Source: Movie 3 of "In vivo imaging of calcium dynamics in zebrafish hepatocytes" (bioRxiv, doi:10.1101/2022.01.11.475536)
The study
The authors made a transgenic zebrafish line with a calcium sensor in hepatocytes and use confocal time-lapse imaging to follow calcium in the liver of living larvae in several contexts, including growth, feeding, ethanol exposure and laser ablation of cells.

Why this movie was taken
It belongs to a time course of liver growth after functional maturation. Three panels, labelled left to right 5, 6 and 7 dpf (days post-fertilisation), each show a representative liver (left lobe) of a Tg(fabp10a:GCaMP6s) larva. Hepatocytes express GCaMP6s (green, brighter when cytoplasmic calcium rises). Larvae were immobilised with tubocurarine, a neuromuscular blocker, and mounted in agarose with the left side facing the lens. Frames are probably maximum-intensity projections of confocal stacks (planes 6 µm apart, about 90 µm in total), as used for the analysis. There are 20 time points 45 s apart; the printed clock (mm:ss) runs from 00:00 to 14:15. Scale bars 50 µm. The orientation of the animals is not stated for this movie.

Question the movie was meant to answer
What does hepatocyte calcium do over time in the liver at each of these three ages, and does it differ between them?

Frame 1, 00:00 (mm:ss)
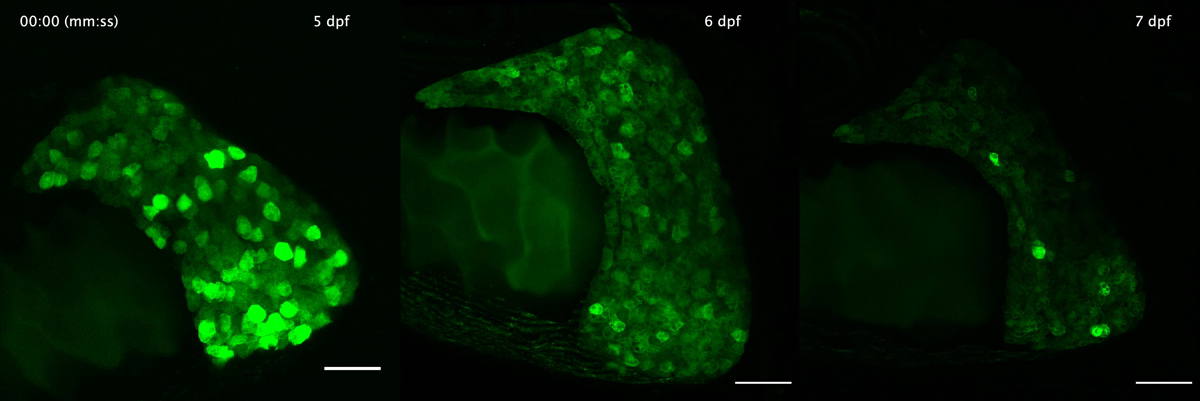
Each panel shows the left liver lobe of a living larva, a packed sheet of hepatocytes curving around a dimmer organ, probably the intestinal bulb, whose folded wall shows at 6 dpf. In hepatocytes generally, hormones or ATP generate IP3, which releases calcium from the ER; pumps then clear it, giving spikes or oscillations that can pass to neighbours through gap junctions. These signals help control glucose output, bile secretion and growth. GCaMP6s reports this calcium, and the movie asks whether its dynamics change as the functional liver grows.

At 5 dpf the hepatocytes are strikingly heterogeneous: dozens glow far above dim neighbours, some isolated and others clustered at the broad end of the lobe, so calcium is apparently elevated cell by cell rather than across the whole organ. At 6 dpf the lobe is larger, with a more even, moderate signal and small brighter cells, several with a dark centre that is probably the nucleus excluding the sensor. At 7 dpf most hepatocytes are dim and only a handful stand out.

One time point cannot separate a transient spike from sustained high calcium or uneven sensor expression. Because each age is a single animal and display settings may differ, flicker over time will be better evidence than brightness.

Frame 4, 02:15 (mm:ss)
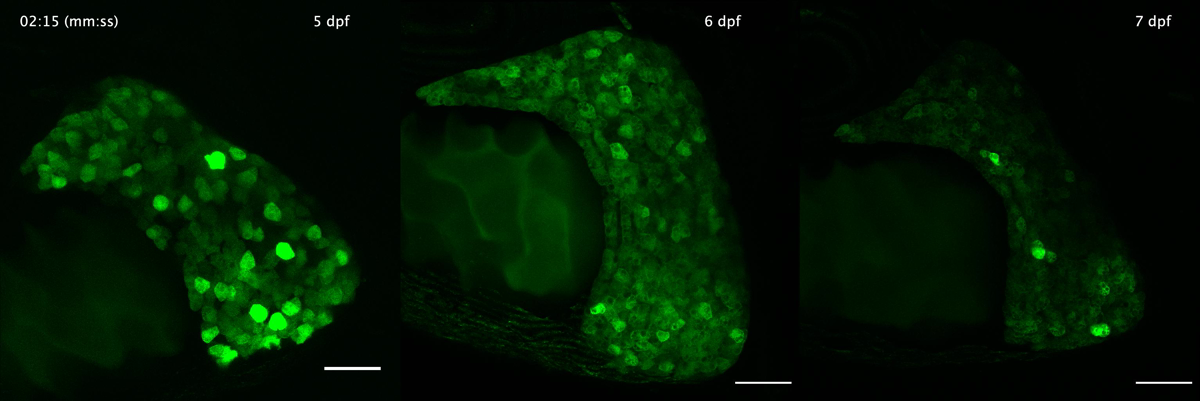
Calcium is probably falling through most of the 5 dpf liver, though regions and single cells differ. The broad end loses about a third of its signal by 02:15, whereas the narrow tip holds and parts of it brighten. Within the broad end, a cell beside one of the brightest hepatocytes fades at each step almost to background, while that neighbour stays bright; a row near the inner edge dims, partly recovers, then dims again. Such unequal changes fit local clearance of calcium by ER and plasma-membrane pumps as stimulation wanes in one region before another. The lobe creeps by no more than about 1 µm per step, and neither that nor bleaching explains a tip that brightens while the broad end fades. No travelling wavefront is resolved at this sampling.

The persistently bright cells may hold high calcium or simply carry more sensor; their signal is saturated, which could hide smaller oscillations.

At 6 and 7 dpf, largely the same hepatocytes stay bright, so the earlier contrast now extends to dynamics. One small 7 dpf cell beside a bright inner-edge hepatocyte does rise by about half. The 6 dpf gut folds shift, probably through smooth-muscle motility, which tubocurarine should spare.

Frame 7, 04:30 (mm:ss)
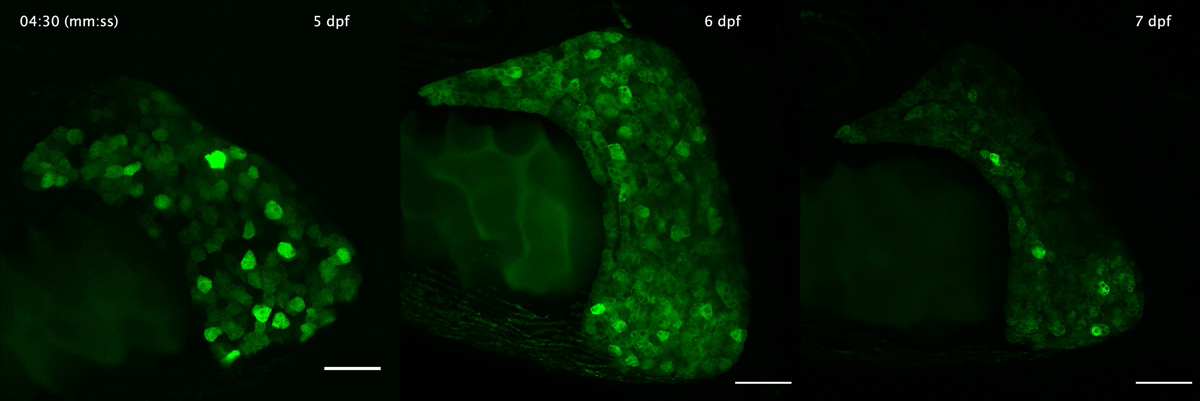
The 5 dpf hepatocytes keep losing calcium, and the decline now reaches cells that had looked persistently bright. Of the two brightest neighbours at the broad end, one drops out of saturation first and the other follows within about a minute; a third bright hepatocyte nearby also dims. Their darker nuclei become visible as the signal falls. This weakens the idea that extra sensor alone made them bright: their calcium was probably high and is being cleared on separate schedules. One hepatocyte near the outer margin stays saturated, so its calcium cannot be judged.

The narrow end behaves as a group. Its hepatocytes reach their brightest at 03:00, while the broad end is already dimming, then lose almost half their signal by 04:30, as does the outer rim beside them. These cells move by no more than about 1 µm per step and the adjoining gut keeps its brightness, so a coordinated regional fall in calcium is likelier than drift.

At 6 dpf a single inner-edge hepatocyte flashes at 04:30, nearly doubling its signal beside unchanged neighbours, the first clear transient in that liver. At 7 dpf a few bright cells also fade, including one of a bright pair near the broad end's edge.

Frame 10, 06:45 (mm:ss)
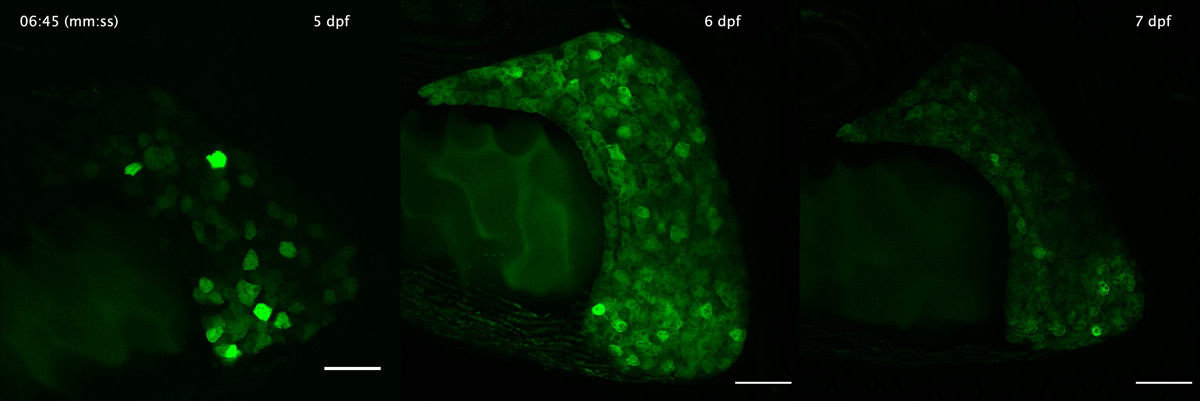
In the 5 dpf liver, calcium probably surges again in a small group of broad-end hepatocytes while it falls over most of the lobe. By 06:00 one of the former bright neighbours, which had dimmed enough to reveal its nucleus, returns to saturation, a cell at the lobe's lower edge doubles its signal, and several cells at the inner corner facing the gut brighten with them; most of these ease slightly by 06:45. A shared stimulus or coupling between neighbours could synchronise such a renewed ER release, so calcium here fluctuates rather than simply decays.

The loss elsewhere follows an order: the narrow tip goes dark by 06:00, then most of the outer rim by 06:45. At 06:45 the tip hepatocytes remain faintly visible where they were, and the gut beside them is unchanged, so a regional calcium fall moving along the lobe fits better than drift. A cell inside the narrow end and the saturated outer-margin hepatocyte stay bright as their neighbours dim.

The 6 dpf hepatocytes hold steady, and the cell that flashed has settled near its earlier level. At 7 dpf, two bright inner-edge cells fade, one already falling at 05:15 and the other only from 06:00, while one near the broad end stays bright, suggesting separate declines.

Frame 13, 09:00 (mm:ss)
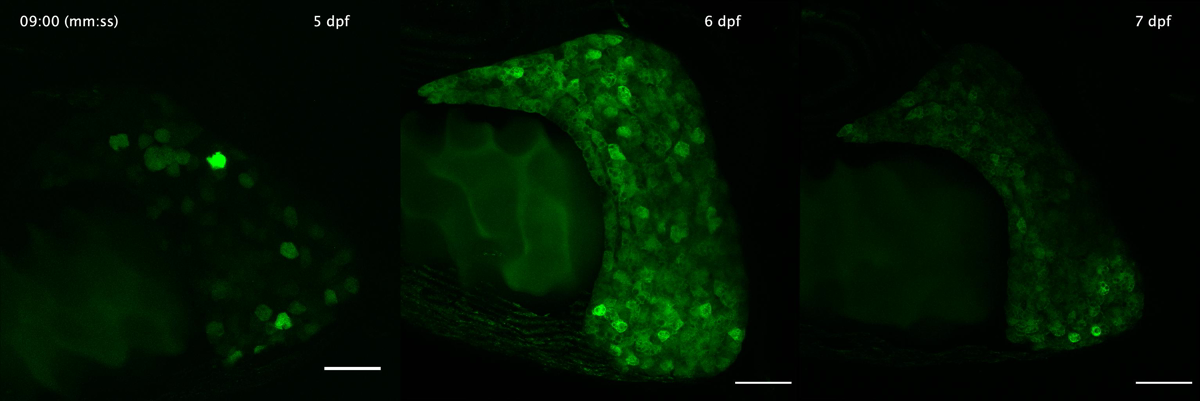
In the 5 dpf liver, calcium probably collapses in the broad-end group that had surged. At 07:30 the cell that had returned to saturation falls to about a fifth of its signal in a single 45-second step, and many inner-edge cells nearly vanish, while its immediate neighbour keeps its place, shape and moderate signal. The dimmed cell is still outlined where it was, so it has cleared its calcium rather than moved away: a rise and fall within a few minutes. The lower-edge cell fades one step later.

Toward the narrow end, groups of hepatocytes take turns. The outer rim, dark at 06:45, lights up together at 07:30 and 08:15, then goes dark at 09:00 just as a cluster lying inside it brightens. Such alternation could suggest a rocking lobe, but dim cells nearby, the dark tip and the gut hold position and signal throughout. Coordinated local calcium pulses are therefore more likely, and the rim-then-inside order may mean that the signal spreads inward. The saturated outer-margin cell still cannot be judged.

At 7 dpf, the bright inner-edge hepatocytes keep fading, while a lower-edge cell triples its signal by 09:00 close to one already bright. Its surroundings are stable, so a new local calcium rise is likely. The 6 dpf liver hardly changes.

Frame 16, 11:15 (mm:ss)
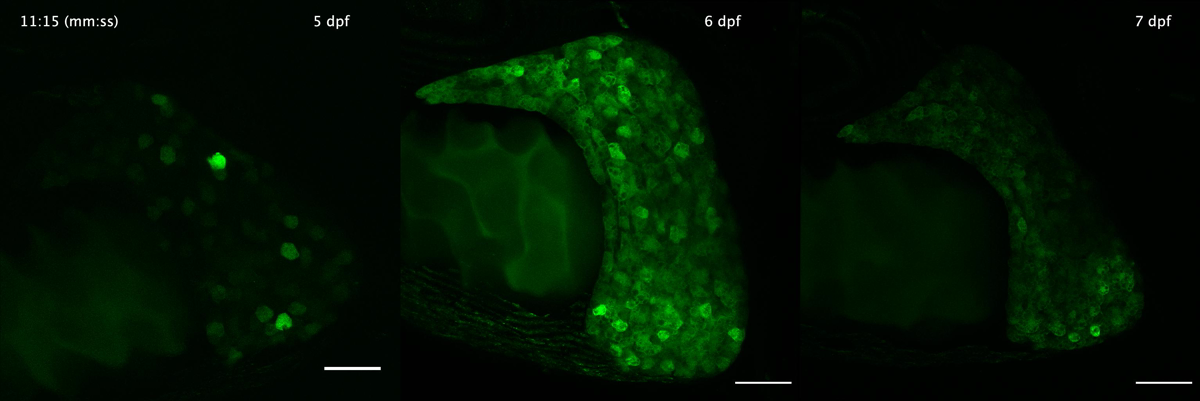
Hepatocytes toward the 5 dpf narrow end are probably still pulsing, although most of the lobe is now quiet. The cluster inside the rim is dark by 09:45; a few rim cells brighten by 10:30; then one cell of that cluster lights up again at 11:15 as the rim dips. Nearby dim cells and the gut stay fixed in place and brightness, so repeated ER release explains this better than drift, again in rim-then-inside order. In the same step a well-separated cell beside a steady, moderately bright hepatocyte rises about fourfold. That spot was also moderately lit until 09:00 and dark from 09:45 to 10:30, so its calcium appears to switch off and on within about two minutes.

The outer-margin hepatocyte starts to leave saturation, and by 11:15 almost none of it is clipped. Its calcium is therefore probably beginning to fall.

At 7 dpf, the lower-edge hepatocyte that brightened by 09:00 peaks at 09:45 and has lost about half of its rise by 11:15, while its bright neighbour persists. A second cell about 30 µm along the same edge peaks more weakly at 09:45 and is back to baseline by 11:15. Clearance thus runs over minutes and differs between cells. The 6 dpf hepatocytes hold steady, so their moderate signal may reflect stable calcium or baseline sensor fluorescence.

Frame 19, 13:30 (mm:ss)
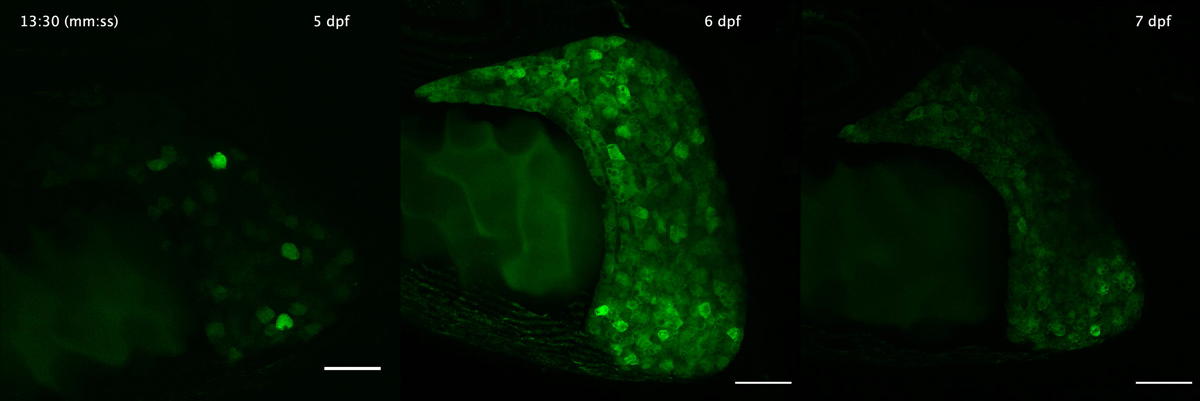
In the 5 dpf liver, one of the two hepatocytes that lit up by 11:15 is probably clearing its calcium. The cell beside the steady, moderately bright hepatocyte holds its signal through 12:45, then loses about half of its rise by 13:30 while that neighbour stays in place and unchanged. A local release followed by pump-driven clearance would fit, with no sign that the calcium spread.

The other cell, nearer the narrow end, dims at 12:00 as the outer rim brightens, returns at 12:45 with an elongated neighbour as the rim wanes, and fades with it at 13:30 when the rim is dark. With the peaks at 09:00 and 11:15, this is its third rise, each one step after a rim peak. Dim hepatocytes a few cell widths away do not move or flicker, so coupled, repeating calcium pulses remain likelier than rocking, although a small local tilt cannot be fully excluded.

The outer-margin hepatocyte, now unsaturated, dims steadily while the moderately bright broad-end cells do not, so a genuine calcium fall is likely there rather than bleaching or a focus change.

At 7 dpf, the lower-edge hepatocyte dims further while its bright neighbour persists, supporting independent clearance. The 6 dpf hepatocytes remain steady.

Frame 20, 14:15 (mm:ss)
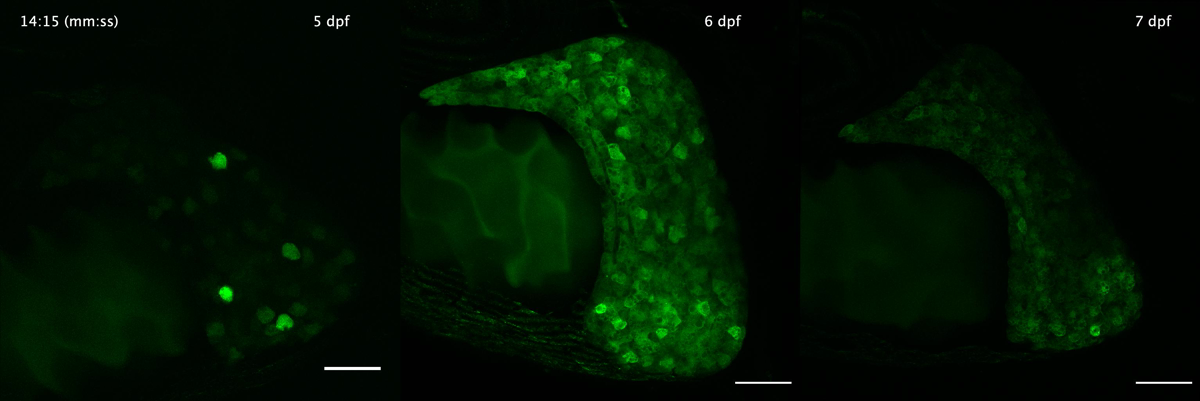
A 5 dpf hepatocyte probably fires a fresh calcium release in the last step. At the broad end's inner edge, facing the gut, a cell rises about sixfold to near saturation within 45 seconds where there was only faint signal. The cells around it and the moderately bright hepatocytes farther out keep their place and signal, so ER release fits far better than movement. No neighbour has followed by the last frame. Elsewhere calcium continues to fall: the pair near the narrow end goes dark while dim cells around it stay put, the cell beside the steady hepatocyte returns to its dark level, completing a transient of about three minutes, and the outer-margin hepatocyte keeps dimming.

At 6 dpf the gut folds and the liver's lower end shift by about 2 µm, and several lower-end cells dim together. Here tissue movement is the likelier cause, because bright cells are displaced with it. The 7 dpf liver is unchanged.

Over 14 minutes, the 5 dpf hepatocytes show large calcium changes, some in single cells and others shared by groups; the 6 dpf liver shows one clear brief flash and the 7 dpf liver a few separate rises and falls. That suggests less activity after 5 dpf, but with one larva per age this movie cannot establish it.

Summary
Hepatocytes generally raise cytoplasmic calcium when hormones or ATP trigger IP3-dependent ER release, then clear it with pumps; GCaMP6s reports the balance. At 00:00, the 5 dpf liver has dozens of hepatocytes far brighter than their neighbours. The broad end fades first, while the narrow tip brightens until 03:00 and goes dark by 06:00, followed by the rim at 06:45. A broad-end group resurges at 06:00 and collapses at 07:30. The outer rim relights at 07:30, and a cluster inside it lights up at 09:00 as the rim goes dark; a cell of this cluster rises again at 11:15 and 12:45, each time one step after a rim peak. Single cells also fire: one is lit from 11:15 and dark by 14:15, and another, facing the gut, lights up at 14:15. These are probably real calcium changes, shared by groups as well as single cells: the tissue creeps by no more than about 1 µm per step and hardly at all after 07:30, while dim cells and the gut keep their place and signal. At 6 dpf one inner-edge cell flashes at 04:30 and the rest stay moderately bright. At 7 dpf, two inner-edge cells fade by 09:00, and a lower-edge cell peaks at 09:45 and then dims over minutes. No organ-wide wave is resolved, although 45-second sampling could miss a fast one.

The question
Partly answered. Calcium at 5 dpf appears high in many hepatocytes at first, then falls region by region, with later group pulses and isolated rises (00:00, 03:00, 06:00, 09:00, 11:15, 14:15). Nearly all of that lobe changes more than threefold in brightness. At 6 dpf almost all cells are steady apart from one flash (04:30) and some tissue movement (14:15). At 7 dpf a few cells change independently (09:45 versus 11:15 is clearest). These larvae therefore differ, with most activity at 5 dpf. The movie does not establish age as the cause: there is one larva per age, and saturation hides early changes in the brightest 5 dpf cells. Steady brightness at 6 dpf cannot be read as steadily high calcium, because sensor expression may differ between cells and animals.

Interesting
1. The 5 dpf liver is brightest at the start and loses most of its signal by 09:00, while the gut beside it stays equally bright to within a few percent. Hepatocytes may be recovering from handling, drug exposure or the onset of illumination, or this may be the falling half of a slow oscillation. I am moderately confident that calcium fell, but not why. Longer recording, varied rest before imaging and a calcium-insensitive red reporter would test this.

2. At 5 dpf, hepatocytes near the narrow end pulse as groups, with the rim peaking before the cells inside it (08:15 then 09:00, 10:30 then 11:15, 12:00 then 12:45), while other cells fire beside unchanged neighbours (14:15). In mouse liver, hormone-evoked calcium travels through lobules as waves, and modelling points to exchange of IP3 through gap junctions (PMC6180170). Patchy coupling or receptor sensitivity could give both patterns here. Confidence in the rim-first order is low to moderate, because a local tilt is not fully excluded; faster imaging with gap-junction block would help.

3. One outer-margin 5 dpf hepatocyte stays saturated until about 09:45, then dims steadily to the end as moderately bright broad-end cells hold their signal. This suggests a prolonged high-calcium state that is finally clearing, rather than extra sensor alone or irreversible overload. Confidence is moderate. Lower gain, longer recording and a death marker could distinguish these.

